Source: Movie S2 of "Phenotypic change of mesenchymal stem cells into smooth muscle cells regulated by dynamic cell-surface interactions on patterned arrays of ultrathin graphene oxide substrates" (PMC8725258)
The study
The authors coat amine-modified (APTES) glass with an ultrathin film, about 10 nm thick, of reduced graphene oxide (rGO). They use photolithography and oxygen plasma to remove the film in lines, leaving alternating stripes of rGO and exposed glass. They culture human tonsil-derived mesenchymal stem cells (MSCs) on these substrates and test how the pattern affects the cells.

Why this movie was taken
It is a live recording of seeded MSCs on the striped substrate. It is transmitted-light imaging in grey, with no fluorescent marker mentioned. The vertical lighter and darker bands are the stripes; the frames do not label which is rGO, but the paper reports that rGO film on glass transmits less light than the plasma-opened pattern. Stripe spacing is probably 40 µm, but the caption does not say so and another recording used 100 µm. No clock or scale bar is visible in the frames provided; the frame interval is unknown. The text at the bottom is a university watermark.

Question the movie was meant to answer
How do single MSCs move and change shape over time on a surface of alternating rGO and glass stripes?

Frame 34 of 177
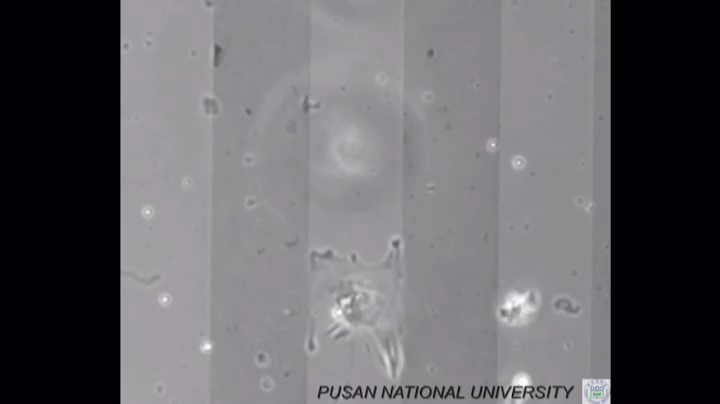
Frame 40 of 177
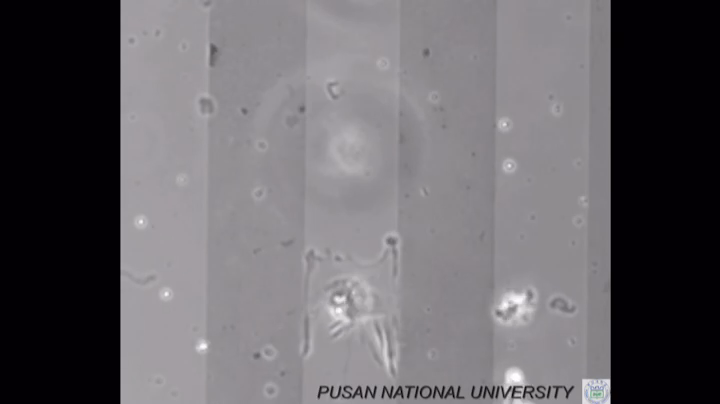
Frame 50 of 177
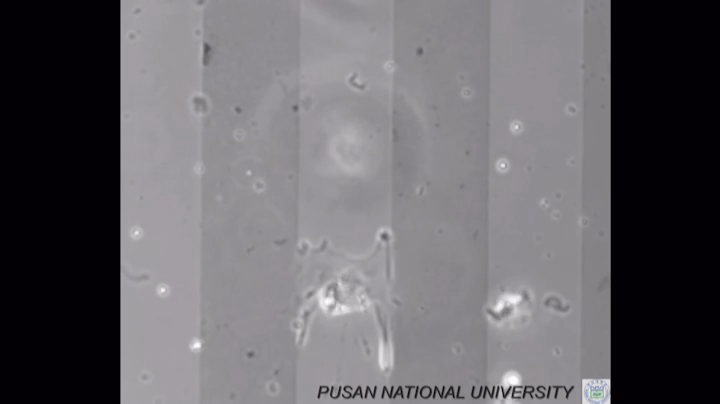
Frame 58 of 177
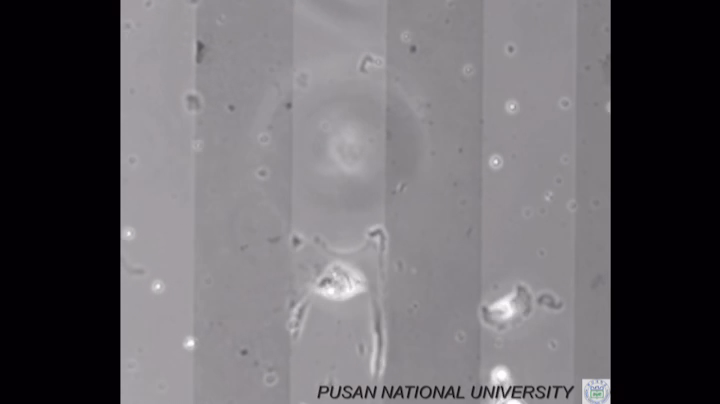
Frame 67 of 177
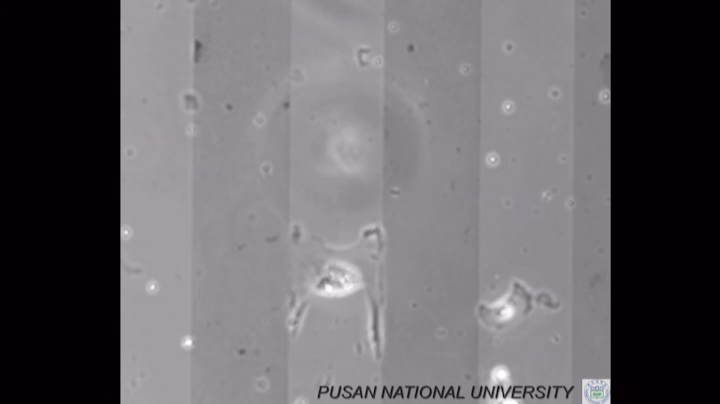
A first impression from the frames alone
Cell edges hang inward over the occupied stripe but stay straight along its borders. Seen: the front is a broad beaded margin in frames 1-16. From about frame 31 the front and rear margins are smooth inward arcs across the middle of the lighter stripe. The flanks, when visible (for example frames 91-111 and 136-177), are straight lines at the borders. Known: on adhesive patterns, spread cells usually arc inward where they span poorly adhesive gaps and protrude over adhesive areas. Here the arcs lie over the stripe that should support the cell. Inference: the border may hold the cell better than the stripe's interior, for example through edge-enriched protein, plasma-edge chemistry, resist residue or the film step. Alternatively, a cell with too little area to fill the stripe may keep only its corners. The early broad front and the neighbour's mid-stripe foot show that the interior is not simply non-adhesive.

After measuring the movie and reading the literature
One stem cell's margins sag between stripe borders
In one filmed stem cell on a glass stripe, the corners stay near the stripe's two borders while the front and rear margins curve inward over the glass; why they do so was not tested.

The decisive tests cannot be run here: no movie images adhesion, actin or force, and none shows live cells on plain glass or plain rGO. What follows describes one cell. It sits on a lighter stripe, which the paper labels glass, in a file of 30 distinct pictures stretched to 177 frames.

The core of the observation is there. Measured from a line joining its front tips, the front is nearly flat in frame 16 (5 px over 83 px) and at least 12.6 px deep in 25 of 25 traced pictures from frame 34, reaching 32-43 px in frames 124-160. In 25 of 26 pictures all four hand-read tips lie within about 11 px of a border. Several details need correcting. The front is half beaded until about frame 46 and angular around 100-130. The rear was already concave in frame 16. The flanks are straight by eye in some middle pictures only; the right bows inward around 121-136, and the left ends as a row of spikes. A border score for flank presence passed in 13 of 23 pictures on the left and 10 of 23 on the right.

Why hang inward over the preferred surface? I favour an ordinary answer: sideways spreading stops at the film, adhesions there mature, and unpinned margins are pulled in. Rows of adhesions along pattern edges (PMC7357833; PMC7017285) and inward arcs between anchors (PMC8391736) are in print. Applying them here is inference. Some measurements sit badly with it. The implied front radius falls from about 76 to 41 px at nearly the same chord, so tension or adhesion must change with time; published arcs bridge passivated gaps; and neither the neighbour nor the incoming process shows the shape. A partly retracting cell whose width happens to match the stripe is a fair rival.

A specially sticky border has no direct support. Pads and feet also lie inside the stripe, and the neighbour places a foot in mid-stripe. The paper's height and potential profile shows a step without an obvious border feature, but it does not report protein or adhesion.

Neither other movie shows a stable four-cornered cell: S3 has brief forks in at least two cells and mostly spindles; S1 has no cells.

The paper says rGO edges guide cells, appears to show this cell early in Fig. 2d beside indented fronts, and shows inward-curving stained margins in Fig. 3b. I found no measurement of curvature in what I read; the supplement's pictures could not be opened. This is a single new example of known cell mechanics, of modest interest.

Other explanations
1. Border intrinsically more adhesive (edge-enriched protein, plasma-edge chemistry, resist residue, 10 nm step): about 12%. For: tips follow the borders through the movie (26 pictures, one cell). Against: interior feet in this cell and the neighbour's mid-stripe foot; the paper's KPFM profile shows a step of about 10 nm and 144 mV without an obvious extra border feature, though it does not measure protein or adhesion.
2. Lost protrusion or partial retraction gives a shape any four-pointed cell would have, the corners meeting borders because cell width matches stripe width: about 20%. For: body phase-bright and compact in 57-87; the arc deepens after the beaded front is lost; only one cell has the shape. Against: the front corners advance along the borders during most of the movie (hand-read). It overlaps with the best reading; cell area was not measured.
3. Imaging artefact: about 3%. Unlikely for mid-stripe arcs; a real concern for the flanks, since cell-free right border scored as high in 7 of 23 pictures.

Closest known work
Nearest: PMC8391736 (passages read): U2OS cells on cross-shaped fibronectin patterns form inward near-circular actin arcs between adhesive sites, R = line tension / surface tension. Same: pinned ends, concave margins. Differs: arcs span passivated areas. What is left as new: one MSC showing concave margins over the stripe it occupies, on etched rGO/glass; a descriptive example only.
PMC7357833 (passages read): on 5 and 10 µm fibronectin lines, rows of focal adhesions line up along the line edges. Differs: narrow lines; the passages read do not treat margin curvature.
PMC7017285 (review, passages read): FAK and phosphotyrosine at the inner border of adhesive micropatterns, cells aligned along it. Differs: stripes about 10 µm wide.
PMC10482382 (passages read): actin cables at concave fronts, adhesions at convex fronts. Differs: images are of MDCK colonies; single cells are simulated.
PMC9203963 (passages read): cells anchored on small islands; less close.
PMC2652852 (perimeter curvature and lamellipodia), cited in PMC10482382, was not available.

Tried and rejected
Free automatic tracing of flanks (paths jumped inward; discarded). Border ridge score: at least 1.4 times cell-free border in only 13 of 23 (left) and 10 of 23 (right) pictures, and it does not measure straightness; from frame 106 the reference rows score high even without a cell. My first draft said the right flank failed to separate "in most frames"; recounted, it is higher than cell-free border in 16 of 23 and not in 7. I also withdrew "far beyond tracing noise", since noise was not measured. Texture segmentation of the whole cell was started but not used. Not run: arc circularity, cell area, a blind re-reading of tips, a cell count in Movie S3; no calls remain. Literature searches found no closer match; they cover only titles and abstracts of open papers.

